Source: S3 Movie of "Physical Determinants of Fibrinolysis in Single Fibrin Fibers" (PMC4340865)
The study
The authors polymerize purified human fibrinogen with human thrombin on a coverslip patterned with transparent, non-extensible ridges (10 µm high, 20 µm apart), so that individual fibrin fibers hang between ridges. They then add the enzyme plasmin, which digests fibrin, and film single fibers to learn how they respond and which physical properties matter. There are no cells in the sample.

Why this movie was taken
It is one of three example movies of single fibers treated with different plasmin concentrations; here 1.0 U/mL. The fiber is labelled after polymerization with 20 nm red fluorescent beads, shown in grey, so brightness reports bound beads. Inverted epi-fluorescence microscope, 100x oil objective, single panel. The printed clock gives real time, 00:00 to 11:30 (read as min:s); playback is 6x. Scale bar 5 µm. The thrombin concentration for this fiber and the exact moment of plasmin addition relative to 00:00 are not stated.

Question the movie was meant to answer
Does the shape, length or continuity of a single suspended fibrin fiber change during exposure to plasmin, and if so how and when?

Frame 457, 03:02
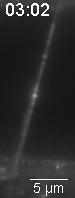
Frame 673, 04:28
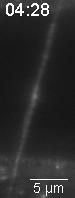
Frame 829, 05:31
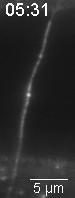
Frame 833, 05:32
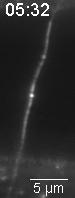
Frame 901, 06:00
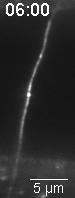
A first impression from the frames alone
Sideways shaking rises before the fiber bows, as if tension falls before length is gained. Measurements in the notes put second-to-second sideways motion below 0.01 µm until about 03:30, near 0.03 µm by 04:28 and near 0.1 µm by 05:30. Bends are first evident at about 04:45, and the sheets show a straight fiber at 04:15 and a bent one at 04:55. Established mechanics: a taut strand fluctuates more as its tension falls. Inference: plasmin first uses up the built-in tension, then makes the unloaded fiber longer than the gap. The fluctuations would then be a label-based tension readout during the otherwise silent lag. Heat, flow and vibration are not separated.

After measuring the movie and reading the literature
Digested fibrin fibers tremble before they visibly sag
In three of three filmed fibrin fibers exposed to plasmin, sideways trembling rose above measuring error while the fiber still looked straight, but only in one of three did it come before the smallest measurable bend; loss of the fiber's built-in tension is the likely but untested cause.

A fibrin fiber stretched between two ridges resembles a string: while taut, small forces barely move it. The first reader proposed that plasmin lets the string go loose before it grows longer, and that loosening shows as trembling. Two limits come first. No movie lacks plasmin and no force was measured, so the cause is untested. And the strict order fails in two of three fibers.

The trembling itself is seen in three of three. In the main movie the half-wave amplitude scatters by 5-7 nm until 03:30, 10 nm to 04:00, 22 nm to 04:30 and 41 nm to 05:00. Artificial motionless fibers with the same blur give 8.6 nm at 04:00, so the rise is physical from 04:00 and marginal before. The ridge does not tremble with it. In S1 and S2, trembling rises at steady focus.

The order depends on how small a bend one counts. Against a visible one-pixel bow, trembling is earlier in all three: by about 35 s in S1 and 50 s in the main movie, while S2 never holds such a bow in the stretch tested. Against a static change of 15 nm in any of four modes, trembling is earlier only in S2 (285 against 365 s); it is later in S1 (87 against 75 s) and in the main movie (234 against 207 s). In the main movie, defocus accounts for much of that earliest change, but about 20 nm of bow remains at 04:00-04:30 after correction.

The second mode also rises, modes are not consistently linked, and successive frames show little memory: fast random forcing fits better than drift or uniform flow. Mode ratios do not settle whether the motion is that of a thermal string. If thermal and unblurred, 20 nm means about 37 pN and the early floor at least 0.6-0.9 nN, so trembling could report only the last part of the tension. About 0.01% of slack might already be present.

The source paper already links thermal 'vacillations' of elongated fibers to lost tension, calling tension loss and lengthening simultaneous; its model has free length pass the gap length gradually. Its viewed figures show no fluctuation data. A later bead-label study scores fibers only as tense or elongated. What is left as new is modest: amplitude and timing in three elongating fibers. Needed: inactive plasmin, a sealed chamber, known exposure and a force sensor.

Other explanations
1. Shaking and slack are one event, with slack hidden below a pixel or along the optical axis. FOR: S1 and S3 show static change of 15 nm before the 2x shaking mark; from 04:30 the S3 fiber comes into focus while the ridge blurs further. AGAINST: in S2 shaking leads static change by about 80 s. About 30%, overlapping with the favoured account, since tension loss still underlies it.
2. Buffer flow or convection acting on a softening fiber. FOR: leftward bow in S1 and S3. AGAINST: mode 2 excess, no positive frame-to-frame memory. Fast non-uniform flow is not excluded. About 15%.
3. Defocus-inflated error. FOR: fiber and ridge blur together from 02:00 to 04:15 in S3; it explains most of the signal before 04:00 and part of the early bow. AGAINST: floor 8.6 of 22 nm from 04:00; steady focus in S1 and S2. About 3% as the whole cause.
4. Stage or camera vibration. AGAINST: ridge jitter 1.4-4.1 nm (S1) and 2.4-4.8 nm (S2, lower ridge) does not follow the fiber; the upper S2 ridge is noisier, 9-11 nm, but flat. Under 3%.
5. Lower bending stiffness or splitting alone. Negligible while tension is near 1 nN (estimate). About 5%.

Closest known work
PMC4340865 (opened; source and nearest): same fibers, qualitative thermal motion read as lost tension. What is left as new: the amplitude and its onset time relative to the bow, in three fibers.
PMC10081780 (opened by keyword): bead-labelled fibers lose tension and elongate in plasmin, depending on bead concentration; scored tense or loose; no fluctuation measure in the passages returned. It also cautions that the beads alter the outcome.
PMC5467299 (opened by keyword): review repeating the source result; no fluctuation readout in the passages returned.
PMC11703044 (opened by keyword): cleavage model in which tension snaps fibers; no fluctuations in the passages returned.
PMC6432112 (not opened, abstract): Brownian fluctuations of a chain near buckling; general physics.
Nine searches found no use of fiber fluctuations to follow tension in lysis; only openly licensed titles and abstracts were searchable.

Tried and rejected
Strict 'shaking first': fails in S1 and S3 at 15 nm with all modes. Rise at 03:30 in S3: not separable from defocus noise. Mode ratios as proof of a thermal string: undecided. Tension gauge over the whole lag: the noise floor hides anything above roughly 1 nN. Defocus-only and vibration: rejected from 04:00. The lower-ridge bead is too noisy (about 1-19 nm), so the ridge band was used. No identical consecutive frames. S2 at 24-48 s gives a large false fluctuation at a focus change; excluded, as was S1 before its refocus at about 57 s.

